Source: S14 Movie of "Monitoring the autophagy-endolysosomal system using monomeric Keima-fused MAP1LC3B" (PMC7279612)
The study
The authors made transgenic mice expressing LC3B, a protein found on autophagosome membranes, fused to mKeima, an acid-stable fluorescent protein whose excitation depends on pH. They test it as a reporter of the autophagy-endolysosomal system in mice and in cultured mouse embryonic fibroblasts (MEFs).

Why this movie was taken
It is one of a set of medium switches with or without chloroquine (CQ, 50 µM), a lysosomotropic drug used to block lysosomal degradation. Live mKeima-LC3B MEFs were kept in nutrient-rich DMEM + CQ for 60 min, then the medium was changed to DMEM without CQ. Single merged confocal panel: green is mKeima excited at 458 nm (neutral pH), red is mKeima excited at 561 nm (acidic pH); overlap looks yellow. Z-stack of 2. The caption says one image every 5 s; the printed clock runs from 0 to about 5 min 38 s, and many file frames are repeats. The moment of the medium change is not stated. Scale bar 20 µm.

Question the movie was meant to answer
Does the balance of neutral and acidic mKeima-LC3B signal change when CQ is removed in nutrient-rich medium, and if so how fast and where in the cells?

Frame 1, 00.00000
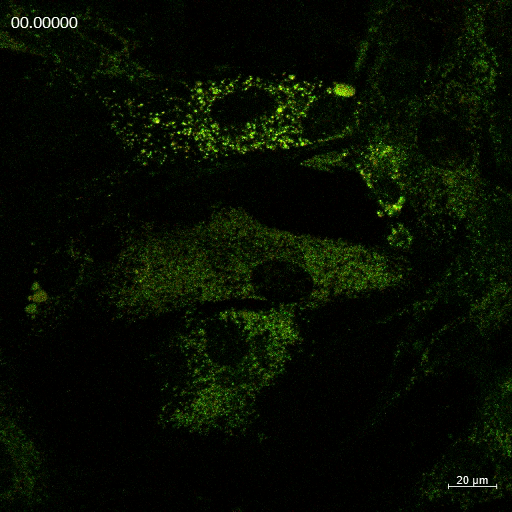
These fibroblasts carry LC3B, which stays soluble in the cytoplasm until it is lipidated onto autophagosome membranes; copies on the inner membrane are delivered to lysosomes when the two fuse. The attached mKeima is known to survive lysosomal proteases, so it reports the pH around it: 458 nm excitation favours neutral surroundings, 561 nm acidic ones. Chloroquine, a weak base, becomes protonated and trapped in acidic compartments and buffers away their acidity; other work shows it also impairs autophagosome–lysosome fusion. Washing it out asks whether the proton pump V-ATPase can restore acidity while nutrients are plentiful, and how quickly.

At clock zero, the cells look as expected after an hour in the drug, although there is no untreated frame for comparison. One cell has packed its cytoplasm around the dark nucleus with mKeima-LC3B puncta, in which the neutral signal dominates or overlaps the acidic one, and almost none are purely acidic. These could be unfused autophagosomes or lysosomes with raised pH; colour alone cannot separate them. The large neighbouring cell keeps its reporter mostly diffuse and out of the nucleus, so the cells differ in reporter level or autophagic load. An oval body about 8 µm long beside the punctate cell carries both signals; it may be a swollen vacuole or a cell fragment.

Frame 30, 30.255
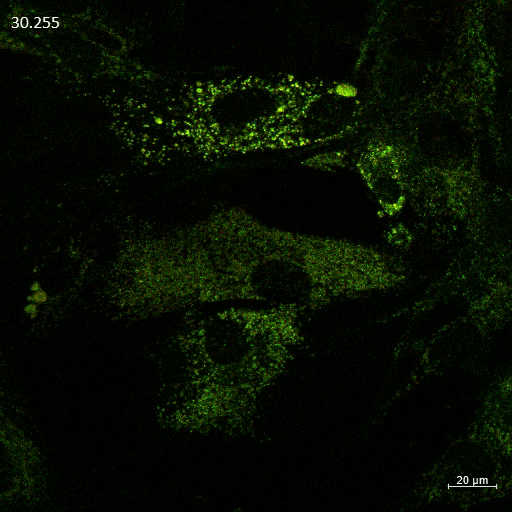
Over these 30 seconds the fibroblasts hold the chloroquine-treated state: mKeima-LC3B puncta in the crowded cell still give mainly neutral or overlapping signal, and no purely acidic population builds up. The large neighbour also keeps its reporter diffuse, with no new puncta standing out. mKeima's excitation is known to respond to pH almost immediately, so the steady balance suggests that the compartments themselves have not re-acidified, rather than that the sensor is lagging. Either chloroquine is still in the medium, since the moment of the switch is unknown, or it has been removed but trapped drug is still buffering the lumens while V-ATPase pumps. Puncta that are unfused autophagosomes would stay neutral in either case.

The largest puncta keep their places beside the nucleus while smaller ones shuffle slightly, as expected of vesicles jostling or making short trips on microtubules. The oval body keeps its size and both signals, shifting by less than about 1 µm, which does not settle what it is.

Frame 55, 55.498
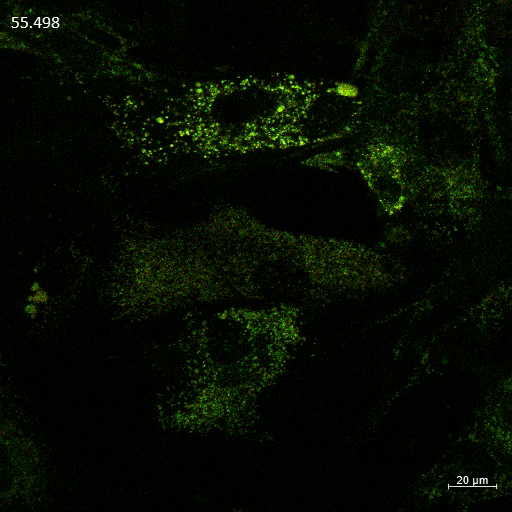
The compartments still show no re-acidification: puncta in the crowded cell keep their neutral or overlapping mKeima-LC3B signal, and their balance is flat from clock zero. Then, within a single 5 s step, the large diffuse cell loses about 40% of its signal and its nuclear outline blurs, while a rounded body below the small punctate cell fades to a faint haze. The crowded cell's puncta stay bright.

Loss of LC3B by degradation would hardly strike a whole cytoplasm and a separate body together this fast, and lysosomal recovery should first change the puncta. The dimming also starts abruptly at one scan line and affects the cells scanned after it, so the crowded cell was probably spared only because it had already been scanned. A sudden focus shift part-way through the scan is the best explanation. The companion recordings of medium changes show similar abrupt dimming, including one between two drug-free media, so this probably marks the start of handling for the switch. If so, the earlier stability was recorded with chloroquine still present and says little about recovery. The rounded body may instead be a loose fragment displaced by flow.

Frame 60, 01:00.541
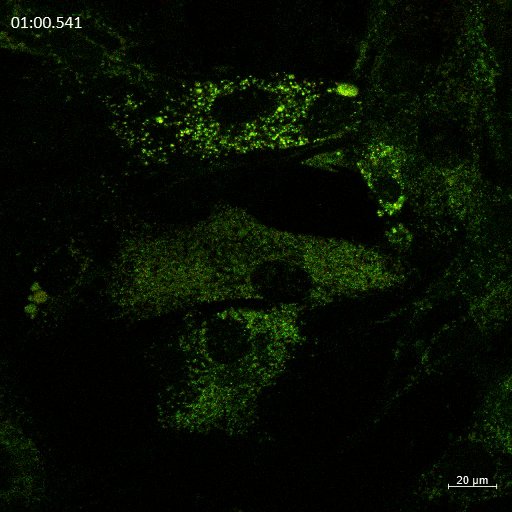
The fibroblasts regain their earlier appearance within one 5 s step, so the dimming was not a loss of LC3B. The large cell's diffuse mKeima-LC3B brightens again around a sharply outlined nucleus, and the rounded body below the small punctate cell reappears in place with distinct puncta. Cells could hardly resynthesise a whole cytoplasm of reporter this fast, so a brief focus shift is the best explanation. The body's return argues against my earlier idea that it was a loose fragment swept away by flow.

The puncta show no re-acidification; they move the other way. With brightness restored, the acidic-to-neutral ratio has fallen by about a tenth in the crowded cell's puncta, the diffuse cell, the lower cell and the oval body alike. Because cytosolic reporter shares the fall, it is not specific to lysosomes. The companion change from DMEM to fresh DMEM, with no drug involved, shows a similar brief fall just before its larger signal loss, so an effect of handling or of the optics is likelier than further lysosomal neutralisation. That resemblance supports a medium change in progress here, although this movie does not record the switch itself.

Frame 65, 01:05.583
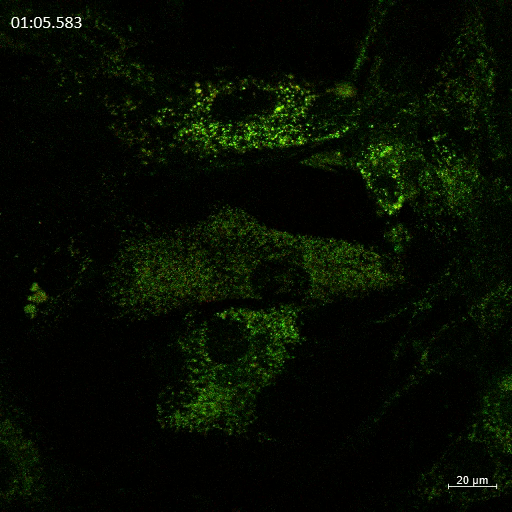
The cells are probably being sampled at a new height again, rather than changing their autophagic state. Within one 5 s step the oval body fades to a haze and the crowded cell's flank far from it dims, while the puncta beside and below its nucleus stay bright and mainly neutral. Sharper puncta also appear in the cells beside the small punctate one. Autophagosomes are known to take minutes to form, so these were almost certainly already there, out of focus.

Re-acidification is not what dims the flank and oval body. Both lose neutral and acidic-excited mKeima signal together, whereas acidifying lumens should gain the acidic signal. The oval body's balance is unchanged from 5 s earlier. The brightest flank puncta look slightly more acidic than the perinuclear ones, but no more so than at clock zero. The slightly more neutral balance that appeared across the field at 1:00 persists in the perinuclear puncta and in the diffuse cytoplasm, again arguing against lysosomal recovery. This second disturbance fits continued handling of the dish, though the medium change remains unproven.

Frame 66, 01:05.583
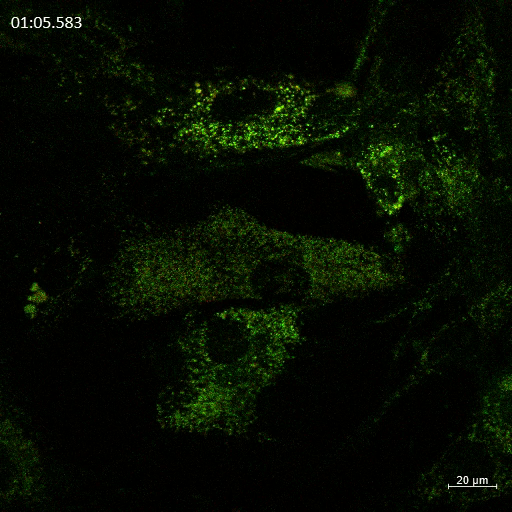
The fibroblasts are shown at the same instant as before: the clock still reads 01:05.583 and the mKeima-LC3B pattern is identical, down to individual puncta, so this is a repeated image. No biological time has passed, and the match cannot count as evidence that the compartments stayed neutral or that recovery has stalled.

The dimmer flank and oval body therefore remain a single observation. If V-ATPase is about to re-acidify those lumens, the next new time points should show their 561 nm signal rising as the 458 nm signal falls, with the cytosolic reporter unchanged. If the dimming is only focus, both signals should return together.

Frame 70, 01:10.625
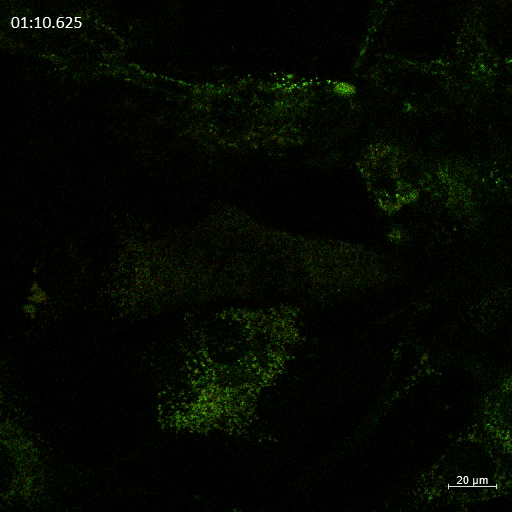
The cells have almost certainly been sampled at yet another height, rather than clearing their autophagosomes. Within one 5 s step the crowded cell's dense perinuclear puncta fade to haze and the diffuse cell dims until its nuclear outline is lost, yet the far part of the lower cell keeps a well-resolved granular pattern. Fusion and degradation could not remove so many vesicles this fast, and acidification should have raised 561 nm signal as 458 nm signal fell; here both drop. Signal falls along one band of the scan and returns partway through the lower cell, so focus probably moved while the image was being taken and the cells were not all sampled at one height.

Meanwhile a row of mainly neutral mKeima-LC3B puncta sharpens along the crowded cell's far edge, continuing into a thin process on one side and the oval body on the other. The body may therefore be a swelling of cytoplasm on that edge or process, rather than the vacuole or fragment I first suggested. Its signal, like most of the punctate signal still visible, is at its most neutral so far, so there is no sign of re-acidification yet. Repeated refocusing still fits a medium change under way, without proving it.

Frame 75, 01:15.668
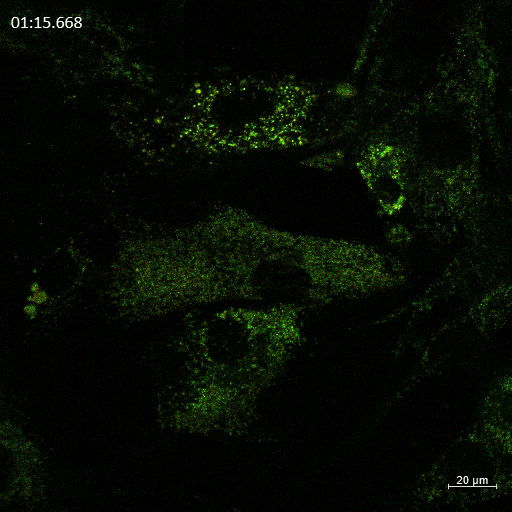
The crowded cell still holds its autophagic load: within one 5 s step its dense mKeima-LC3B puncta reappear around a sharp nucleus, so their fading was a change of sampled height, not clearance. The diffuse cell regains its cytoplasmic reporter and nuclear outline, while the row of puncta along the crowded cell's far edge drops out and the lower cell's granules blur. These vesicle groups may lie at different heights, but because focus was moving during the scan, the exchange does not establish their true depths.

Most perinuclear puncta remain neutral or overlapping, with a balance still slightly on the neutral side of that at clock zero, so lysosomes show no general recovery of acidity after the disturbance. The crowded cell's outer flank again has dim puncta with a larger acidic share, and the oval body's lower rim does too. Because the body was mostly neutral 5 s earlier and is still dim, focus can explain this. The flank could contain a few genuinely more acidic lysosomes, but the body and flank are dimmer than at the start, so the original focus is not restored and the test stays open.

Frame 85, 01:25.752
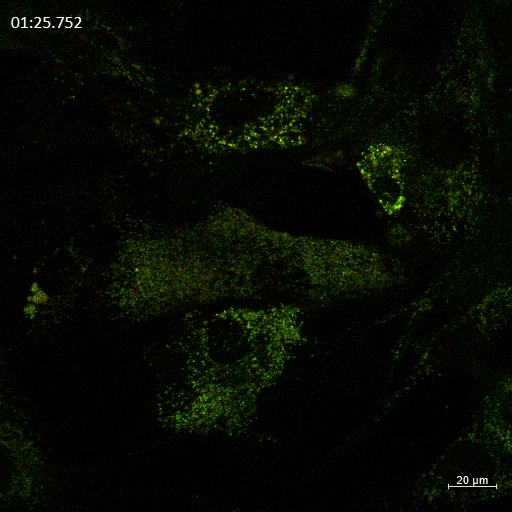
All the fibroblasts shift toward acidic-excited signal over these 10 s, the first such move since the disturbance, but it is not confined to lysosomes. In the crowded cell's puncta the acidic-to-neutral ratio rises from slightly below its clock-zero value at 01:15 to about 13% above it. The diffuse cell's cytoplasmic mKeima-LC3B rises at least as much, and so does the lower cell, so its granules are no exception.

Focus still disturbs the crowded cell, whose puncta dim in both signals. In the better-focused cells the two signals separate: the diffuse and small punctate cells gain acidic-excited signal while their neutral signal falls, as a drop in pH would produce and focus alone would not readily explain. A pH fall in the cytosol, in many small unresolved vesicles, or in both could do this; V-ATPase acting only in large autolysosomes could not. mKeima's pKa is about 6.5 [PMC6936337], so a modest cytosolic change could register. In the companion DMEM-to-DMEM change, the balance also leans acidic by less than a tenth while the image recovers, so part of this shift may be handling. Whether it persists once focus returns is the test.

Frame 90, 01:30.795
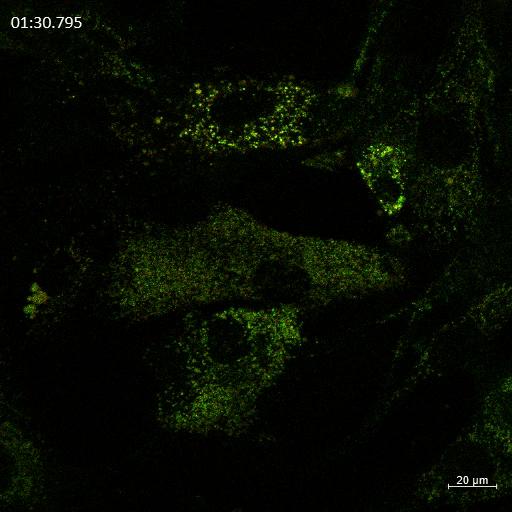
The acidic lean persists in the crowded cell's compartments and, more weakly, in the cytosol. The diffuse cell regains a sharper nuclear outline and its cytoplasmic mKeima-LC3B moves partly back toward neutral, but it stays more acidic-excited than before the disturbance. Over the same 5 s the crowded cell's puncta brighten with their ratio unchanged, still about 13% above clock zero, and its outer flank puncta reappear with a visible acidic-excited share.

The joint brightening of both signals is a return of focus; the ratio is the part that can report pH. Because it stays raised in puncta and cytosol alike, it fits a small general fall in pH, or an imaging offset left by the disturbance, better than V-ATPase acting in lysosomes alone. The lower cell's granules look softer, but its balance is raised too. The oval body's acidic-excited signal is mainly on one side, which could reflect separate vesicles or slight movement between the two excitations. Most puncta keep strong neutral signal, so probably many lumens remain buffered or unfused.

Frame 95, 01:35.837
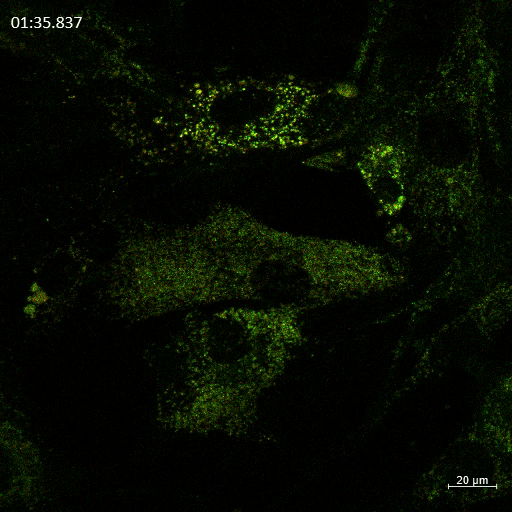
The crowded cell's compartments hold a small acidic lean without progressing over this 5 s step. Its perinuclear mKeima-LC3B puncta sharpen in both signals and stay neutral or overlapping. Their acidic-excited brightness is back to its clock-zero level while their neutral brightness is still about a tenth lower, so the balance is shifted even though few puncta look different. Puncta in the outer flank keep a larger acidic-excited share without becoming purely acidic. The diffuse cell's cytoplasm also stays more acidic-excited than at the start, so this does not isolate recovering lysosomes; a small pH fall across the cell or an effect of incomplete focus would look the same.

The oval body brightens in both signals and regains a clear outline, which fits a return toward the starting focus. Its one-sided acidic signal evens out, weakening the idea of separate acidic vesicles there. An overlapping punctum now shows between it and the crowded cell, in keeping with a swelling on a thin process, though no continuous link is resolved. Buffering by trapped chloroquine and incomplete fusion both remain possible.

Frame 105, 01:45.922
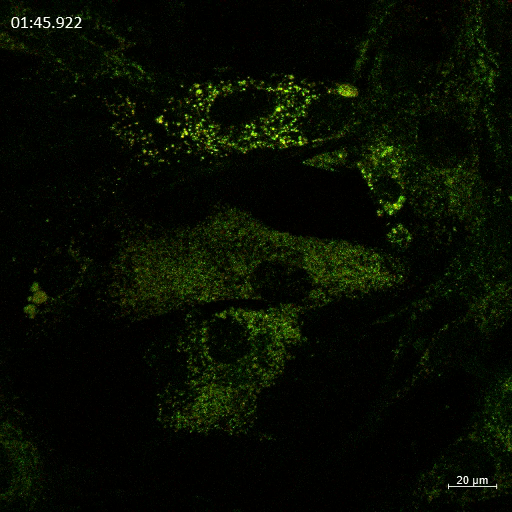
The crowded cell's vesicles come into clearer view over these 10 s while the small acidic lean holds. mKeima-LC3B puncta in the outer flank and along the cell's far edge brighten in both signals, as does the oval body, as expected of thin, flat regions returning to focus. The balance of the perinuclear puncta stays steady, about a tenth more acidic-excited than at clock zero. Because brightness changes and the ratio does not, the lean is unlikely to be only a product of blur.

Flank puncta now carry a larger acidic-excited share than the perinuclear ones while bright, a difference absent at clock zero. They could be partly acidic autolysosomes mixed with neutral autophagosomes, but their strong neutral signal suggests that few, if any, are fully acidic. The diffuse cell's cytoplasm keeps the same raised balance, so a small pH fall outside the resolved puncta remains as likely as lysosomal recovery. Small puncta now partly bridge the crowded cell and oval body, strengthening the idea of a swelling on a thin process, though continuity remains unresolved.

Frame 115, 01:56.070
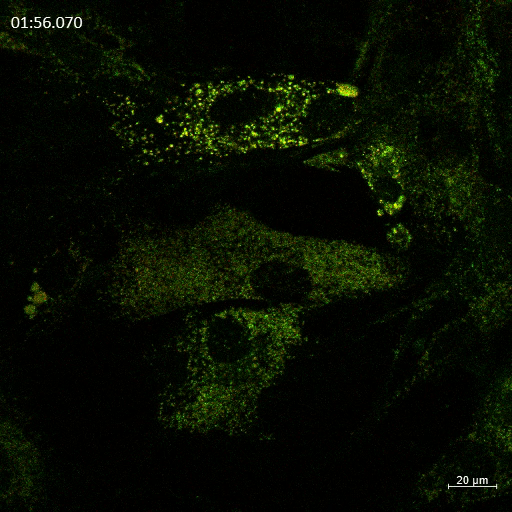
The crowded cell keeps its autophagic load, and its compartments keep a small acidic lean rather than a coordinated recovery. Its perinuclear mKeima-LC3B puncta edge up to about 13% more acidic-excited, relative to neutral, than at clock zero, yet stay neutral or overlapping. Those in the outer flank sharpen and move a little toward neutral, narrowing their difference from the perinuclear ones. Recovering lysosomes should do the opposite, so the idea that the flank held partly acidic autolysosomes is weakened: its extra acidic share probably came mostly from focus.

The oval body brightens in both signals and becomes more overlapping, with acidic-excited signal rising faster. The diffuse cell's cytoplasm also edges further toward acidic-excited signal, while its nuclear outline sharpens slightly. Whatever shifts the balance therefore still reaches reporter outside the resolved puncta, so a small general pH fall or an imaging offset cannot be separated from lysosomal re-acidification. The persistent neutral signal shows that many lumens are probably still buffered by chloroquine or belong to unfused autophagosomes.

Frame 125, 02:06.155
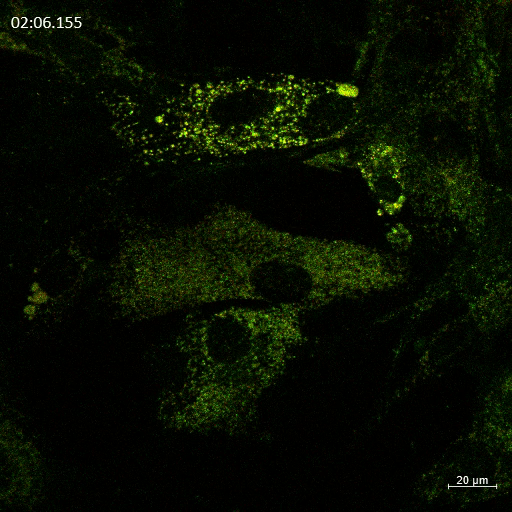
The crowded cell's autophagic compartments hold their small acidic lean without clear recovery. Over these 10 s its perinuclear mKeima-LC3B puncta brighten and stay neutral or overlapping, now about 15% more acidic-excited relative to neutral than at clock zero. The outer flank puncta keep strong neutral signal, and no purely acidic population emerges. The diffuse cell's balance stays raised by a similar fraction as its nuclear outline sharpens a little more, so the shift is still shared by reporter outside the resolved puncta.

The oval body brightens and remains evenly overlapping from end to end, with a balance that wavers slightly as focus returns. Sparse puncta again trace a curved rim from the body around a dark area toward the thin process below, much as at clock zero, which supports the body belonging to the crowded cell's edge. The dark area could be a second nucleus, a large vacuole or a thin, reporter-poor region; these frames cannot tell which.

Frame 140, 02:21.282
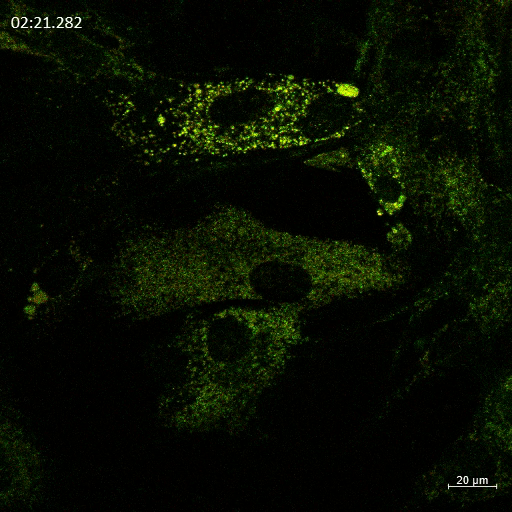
The crowded cell keeps its autophagic load for another 15 s, still leaning slightly acidic but not recovering. Its perinuclear mKeima-LC3B puncta remain neutral or overlapping, with a ratio about 16% above clock zero and little changed over the interval. The outer flank puncta hold both brightness and balance. The diffuse cell's nuclear outline stays sharp, and its cytoplasmic balance remains raised by a similar fraction, so the lean is neither an effect of blur nor restricted to lysosomes.

The small puncta beside the oval body and along the rim below it rearrange by up to about a micrometre while the body barely moves. That fits vesicles still jostling or being carried along microtubules, although 5 s sampling is too coarse to follow most of them individually. The body stays evenly overlapping.

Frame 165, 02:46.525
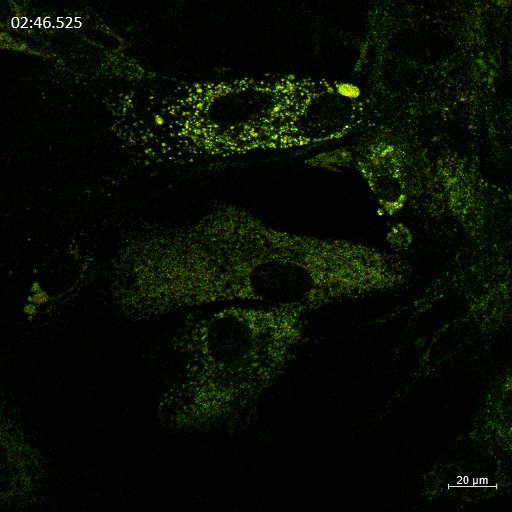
The crowded cell's autophagic compartments creep further toward acidic-excited signal over these 25 s, by a few per cent. Its perinuclear mKeima-LC3B puncta stay bright and neutral or overlapping, and their ratio is now about 18% above clock zero; the outer flank puncta move the same way. Nuclear outlines remain sharp in the crowded and diffuse cells, so this is one of the steadier stretches for judging pH. The diffuse cell's cytoplasm barely changes but stays raised. If chloroquine has already left the medium, drug trapped in the lumens or incomplete fusion probably limits any lysosomal recovery to this small part.

The vesicles remain mobile: puncta between the oval body and the rim below it rearrange by a micrometre or more, while the body shifts only slightly and stays evenly overlapping. Puncta skirt the neighbouring dark area but mostly stay out of it, consistent with a second nucleus or large vacuole, though a thin, reporter-poor region is still possible.

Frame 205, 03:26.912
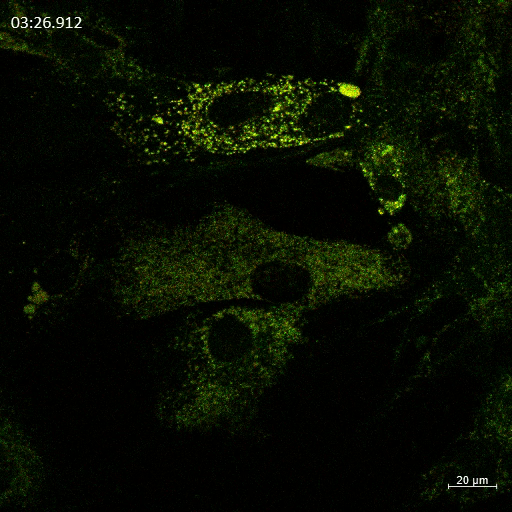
The crowded cell's compartments continue a slow acidic drift over 40 s. Its perinuclear mKeima-LC3B puncta look more overlapping: neutral signal falls by a few per cent while acidic-excited signal holds, bringing the ratio to about 20% above clock zero. No purely acidic population appears, and the outer flank puncta stay neutral or overlapping. The diffuse cell drifts the same way behind a sharp nuclear outline, so either cytosolic pH, small unresolved vesicles or faster bleaching of the neutral signal could contribute. If the disturbance near one minute was the medium change, more than two minutes without chloroquine have restored little acidity. Slow escape is plausible: a model tested on macrophage data gives lysosomal chloroquine a terminal half-life of about 350 minutes after removal [PMC8742698]. Unfused autophagosomes would stay neutral regardless.

Small vesicles beside the oval body and along the rim below keep rearranging while the body stays overlapping. The adjacent dark area keeps a rounded outline about 20 µm across, comparable to a nucleus, but its faint diffuse reporter is brighter than in the cells' clear nuclei and matches the neighbouring thin cell. A second nucleus covered by that cell, a vacuole or a thin region all remain possible.

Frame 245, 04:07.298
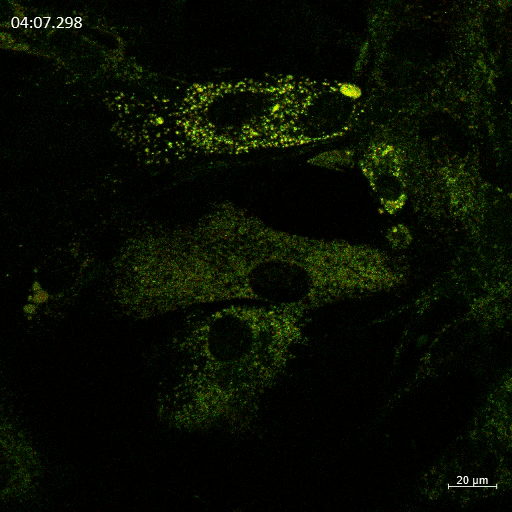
The crowded cell's compartments drift a little further toward acidic-excited signal over these 40 s. Its perinuclear mKeima-LC3B puncta remain neutral or overlapping, but their ratio builds from about 20% to 24% above clock zero, mainly because neutral signal declines. The diffuse cell's cytoplasm and the lower cell shift by similar fractions, so the trend does not single out lysosomes. If the disturbance near one minute was the medium change, three minutes without chloroquine have produced only this partial change. Retained drug, unfused autophagosomes or both could explain why most lumens keep strong neutral signal.

Transport continues: along the crowded cell's lower edge, a nearly continuous bright stretch resolves into a beaded row, and puncta beside the oval body rearrange. The body stays overlapping and barely shifts within this interval. Some of the beading could be slight focus drift, because the rounded body below the small punctate cell also dims, so it need not mean vesicles have dispersed or been degraded.

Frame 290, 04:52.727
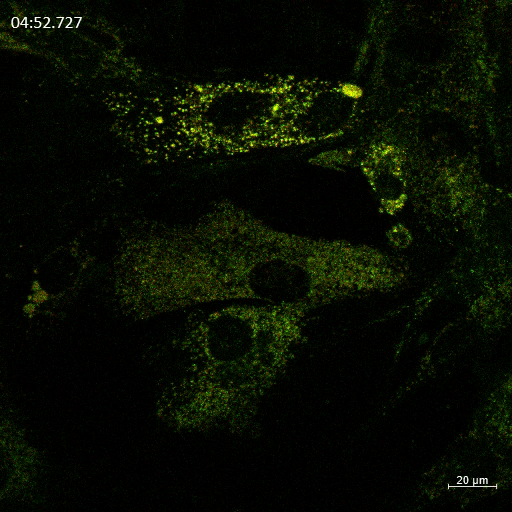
The crowded cell's compartments drift only slightly further toward acidic-excited signal over these 45 s. Its mKeima-LC3B puncta remain neutral or overlapping, with a ratio about a quarter above clock zero, and no purely acidic population builds up. The perinuclear ring thins somewhat by 04:52 while the outer flank puncta stay bright; a small height change toward the flatter part of the cell explains this better than clearance, which should not spare the flank so neatly. The diffuse cell's cytoplasm moves the same way, with neutral signal falling and acidic-excited signal rising slightly. If the switch came near one minute, almost four minutes without chloroquine have left most lumens with strong neutral signal, so trapped drug, unfused autophagosomes or both remain likely.

Vesicle traffic continues: puncta between the oval body and the crowded cell rearrange, and others form a clearer line below the body, strengthening its link to that cell's edge. The body shifts by less than about a micrometre and stays overlapping. The rounded body below the small punctate cell regains a distinct rim, so its earlier dimming was probably focus rather than loss of LC3B.

